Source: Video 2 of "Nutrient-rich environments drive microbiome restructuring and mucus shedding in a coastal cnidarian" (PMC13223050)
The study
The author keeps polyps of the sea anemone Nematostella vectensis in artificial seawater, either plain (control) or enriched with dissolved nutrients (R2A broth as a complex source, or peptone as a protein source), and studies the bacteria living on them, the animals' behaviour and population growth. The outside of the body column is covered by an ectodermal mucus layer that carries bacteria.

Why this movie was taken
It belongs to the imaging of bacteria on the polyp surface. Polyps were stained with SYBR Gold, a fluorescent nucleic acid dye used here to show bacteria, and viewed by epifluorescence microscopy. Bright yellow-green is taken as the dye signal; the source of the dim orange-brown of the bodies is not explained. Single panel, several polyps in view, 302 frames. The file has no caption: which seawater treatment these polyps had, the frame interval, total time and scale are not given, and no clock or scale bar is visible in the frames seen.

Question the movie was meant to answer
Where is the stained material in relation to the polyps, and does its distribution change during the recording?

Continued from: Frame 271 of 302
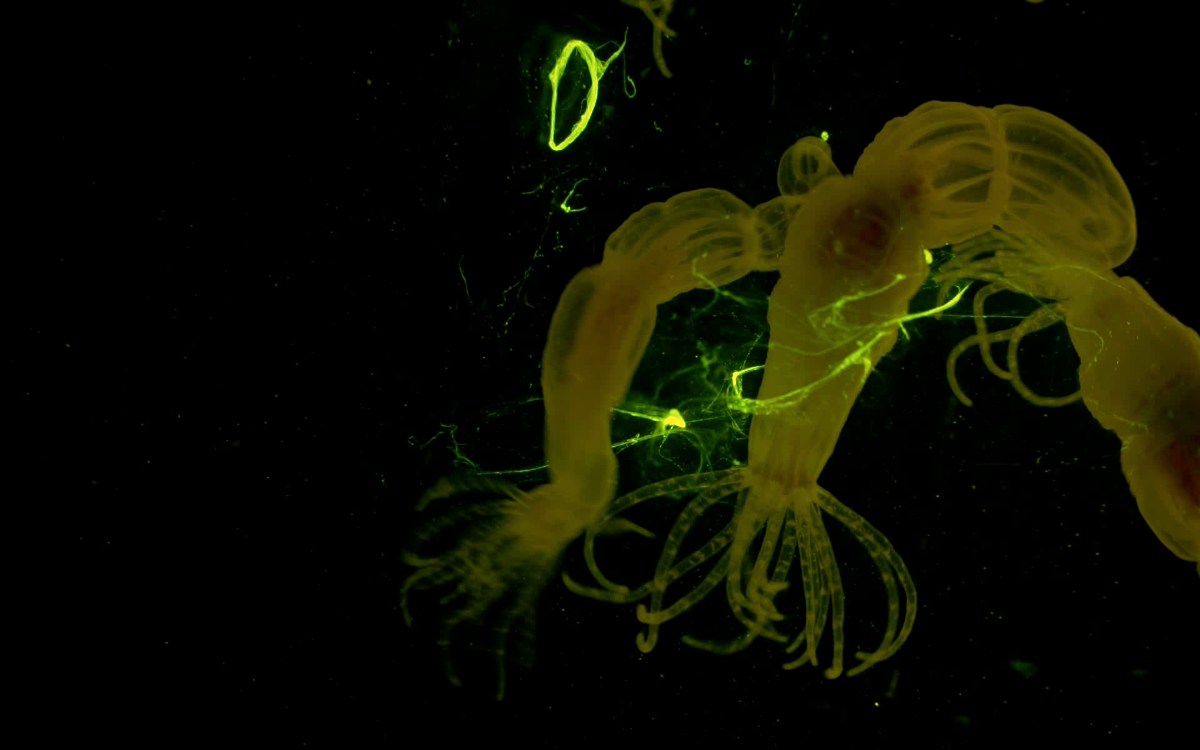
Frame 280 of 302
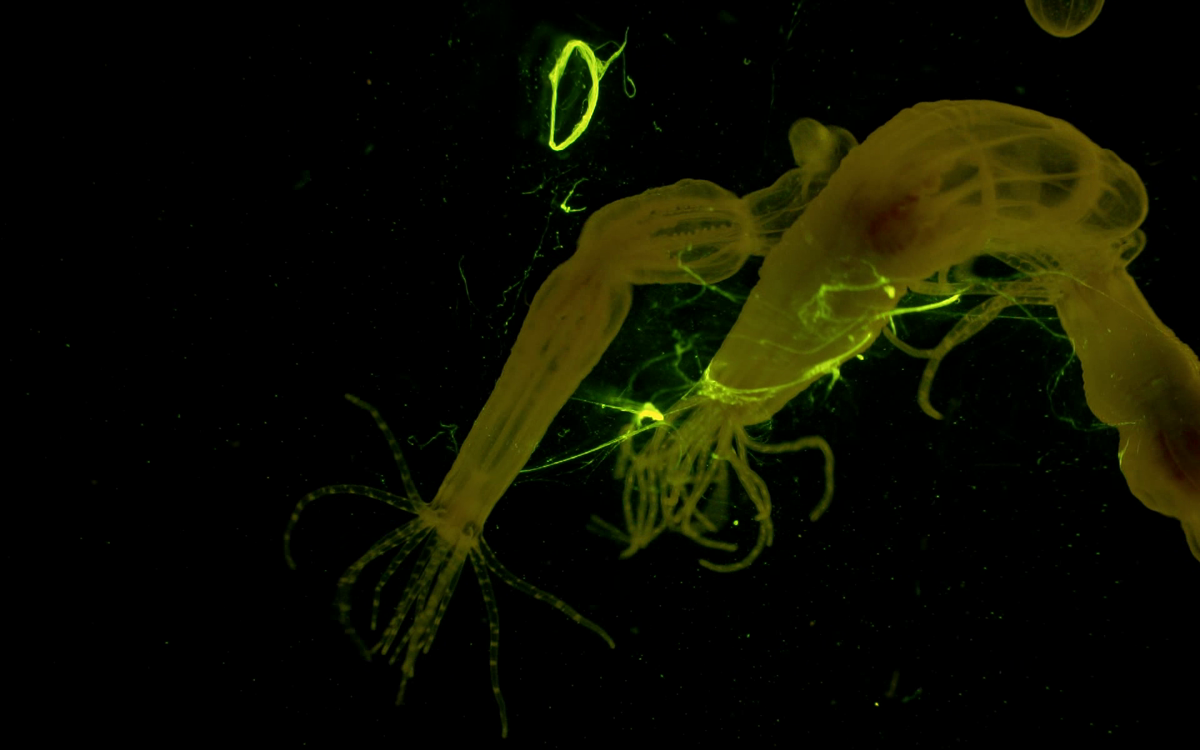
The neighbour pulls its crown back to its own stained band, repeating the start of the uppermost polyp's escape. Its oral column shortens slowly at first, then sharply late in the interval, probably as the mesenteric retractors contract, and its tentacles shorten and bunch. The band shifts only slightly with the swinging column and now encircles the narrow crown base. This revives the slipping-out I had set aside, but the head has not yet passed through.

The uppermost polyp does the opposite: a constriction on its column smooths out as the column straightens and lengthens, and its crown spreads, as expected when retractors relax and gut fluid refills the oral end. Its visible column remains nearly bare. The shed knot stays in the gap, only drawn slightly toward this column along a taut cord that appears to pass beneath it, so release may still be incomplete.

Extended tentacles remain weakly stained, and the empty belt does not change.

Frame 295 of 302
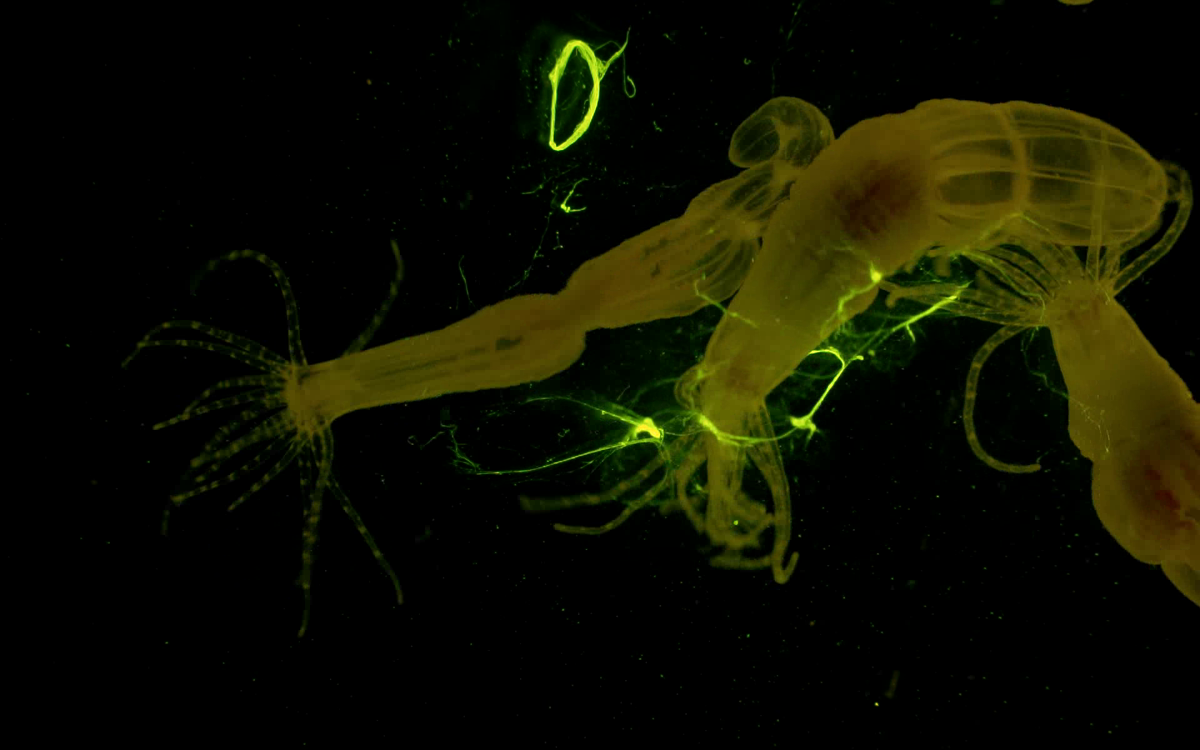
The neighbour is now slipping out of its own band, repeating the releases already seen with the lower-left polyp's loop, the uppermost polyp's belt and the right polyp's net. Its oral end first lengthens its tentacles slightly, then narrows and draws back as the physa runs about two more filling-and-pinching cycles, so retractor shortening and footward fluid flow probably shrink the girth inside the collar. The band slackens and one side lifts off the skin as an angular cord in open water. It now crosses the tentacle bases, with the blunt head on its foot side, and the patch on the mid-column has thinned to a few strands. The tentacles still appear threaded through, so release is incomplete.

The uppermost polyp lengthens its open column and swings it away, uncovering two threads that run from the shed knot to the outer strands without touching its oral column. These stay in place, so that stretch merely passed beneath the animal, although a short strand still overlaps its foot end. The extended tentacles remain weakly stained, and the empty belt is unchanged.

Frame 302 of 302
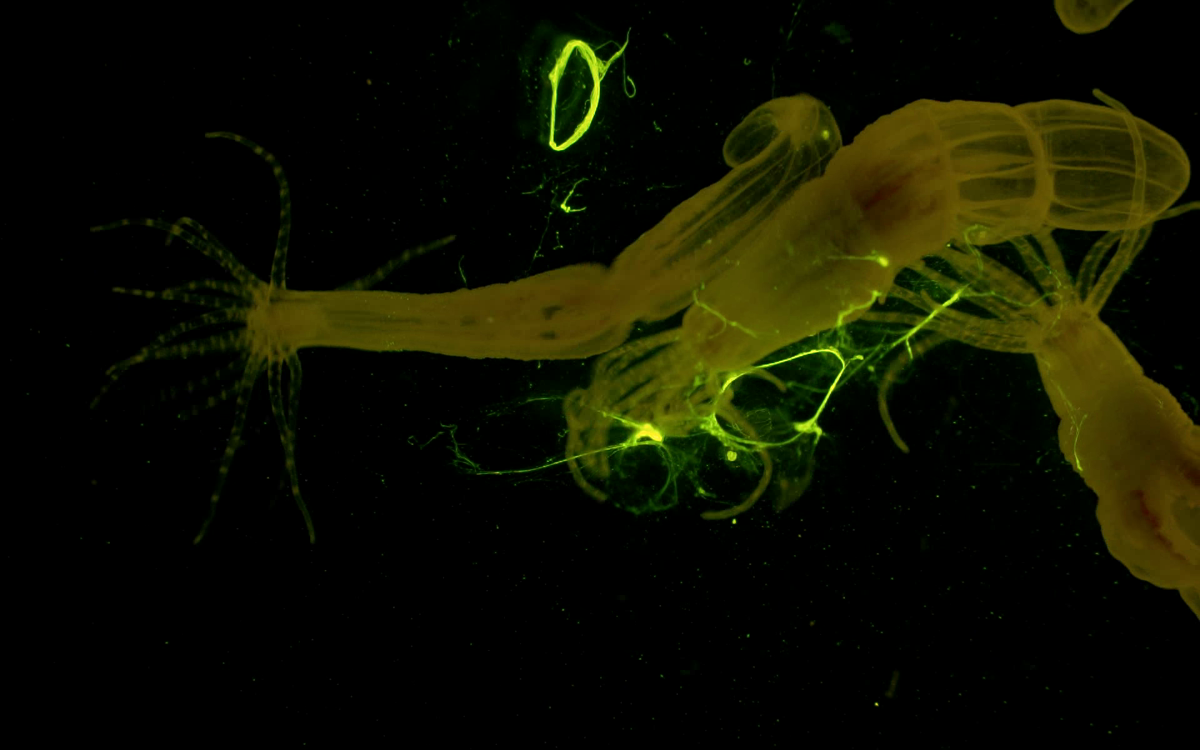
The neighbour pulls its crown most of the way out of its band. After a pause with the tentacles threaded through, the crown collapses abruptly between frames 297 and 299: the tentacles are drawn up, bunch and curl, then swing toward the uppermost polyp, probably through retractor contraction and one-sided bending. The band stays close to the knot and opens into a ring, but a few tentacles still cross it, so complete release is not shown. Threads also remain on the mid-column, so this animal is not fully cleared. Tentacles draped over the shed knot gain no obvious signal.

The uppermost polyp lengthens its open, nearly bare column as its physa refills. The first empty belt keeps its shape, and a faint thread still crosses the right polyp.

Overall, the SYBR Gold-stained material started mainly on mid-columns and ended partly as free loops and knots. Muscle-driven shape changes appear to shed cohesive mucus. Small strands stuck to the dish also brightened in place after polyps uncovered them, so dye was probably still binding, and the larger stained area at the end does not by itself mean more mucus or bacteria. Bacterial content is inferred from the dye, and transfer between animals remains probable rather than proven.

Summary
*Nematostella* polyps use gut fluid as a hydrostatic skeleton: circular muscle probably drives the footward pinches, one about every five to six frames in the neighbour, while longitudinal muscle bends and shortens the body. Times are frame numbers because no interval is given. At frame 1, four contracted polyps carried SYBR Gold-stained cords, presumably bacteria-laden ectodermal mucus, mostly on mid-columns. Through frame 87, peristalsis extended nearly bare physae and bunched or loosened the cords. From 87 to 131, at least three polyps opened weakly stained crowns. From 140 to 188, the lower-left polyp crawled physa-first out of a loose loop, which stayed at the uppermost polyp's foot. At 193–198, the uppermost polyp contracted and withdrew through its belt, leaving a closed, empty loop that persisted to frame 302. By 225 the right polyp's head had left a net that stayed against the neighbour. At 268–271, the uppermost polyp also came away from the lower-left polyp's old loop, now a knot. From 280 the neighbour withdrew through its band, collapsing its crown at 297–299, but tentacles still crossed the band at the end.

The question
The movie answers this partly. Location is clear at this magnification: stained material lies in cords, belts and nets, mainly across mid-columns at frame 1, and tentacles, oral columns and most of the physa remain weakly stained even when expanded (131, 251). Distribution clearly changes: a belt worn at 188 is an empty loop by 198 and still empty at 302, and other material becomes a free knot (271) or opening ring (302). Some apparent changes were only uncovering or body rotation. The amount of stain is not a safe measure: the brightly stained area rises about thirty-fold from frame 1 to 302, but fixed strands and specks on the dish brighten too (one strand by about 80% from 201 to 301), so continuing dye uptake and uncovering probably contribute. Because tentacles stay weakly stained throughout, their bareness is unlikely to be just a short staining time. Transfer between polyps (225–262) is probable, not proven. The movie cannot establish that the stained material is bacterial, the effect of nutrients, or the rate of shedding. Elsewhere, electron microscopy found no bacteria on the *Nematostella* ectoderm once the mucus was lost in preparation, suggesting that bacteria are largely confined to the mucus [PMC8060496].

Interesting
1. The uppermost polyp withdraws its head through its belt (193–198), and the neighbour starts similarly (280–302). This could be active cleaning or a by-product of retraction. I am confident of the slipping, unsure of its purpose. The same study's Video 1, which is not a fluorescence view, also shows polyps leaving pale empty rings and cords behind, so fluorescence excitation is probably not needed; whether those animals were stained is not known. Compare withdrawal rates in unstained polyps with mucus removed, left intact or replaced by inert collars.

2. The empty belt holds its shape for about 100 frames, even as tentacles cross it, and a stretched thread recoils within one frame when it lets go (205–206). This suggests elastic, perhaps cross-linked mucus, possibly with bacterial polymers or extracellular DNA. I am fairly confident of its cohesion, not its composition. Test with mucin and DNA stains, bacterial FISH, and DNase or mucin-degrading enzymes.

3. The right polyp's net stays on the neighbour after its head leaves (203–262), and the lower-left polyp's loop is left against the uppermost polyp, so shed mucus might carry bacteria between polyps. My confidence is moderate, because a thread still crosses the right polyp. Pair polyps carrying differently labelled bacteria, separate them after contact, and count exchanged cells.

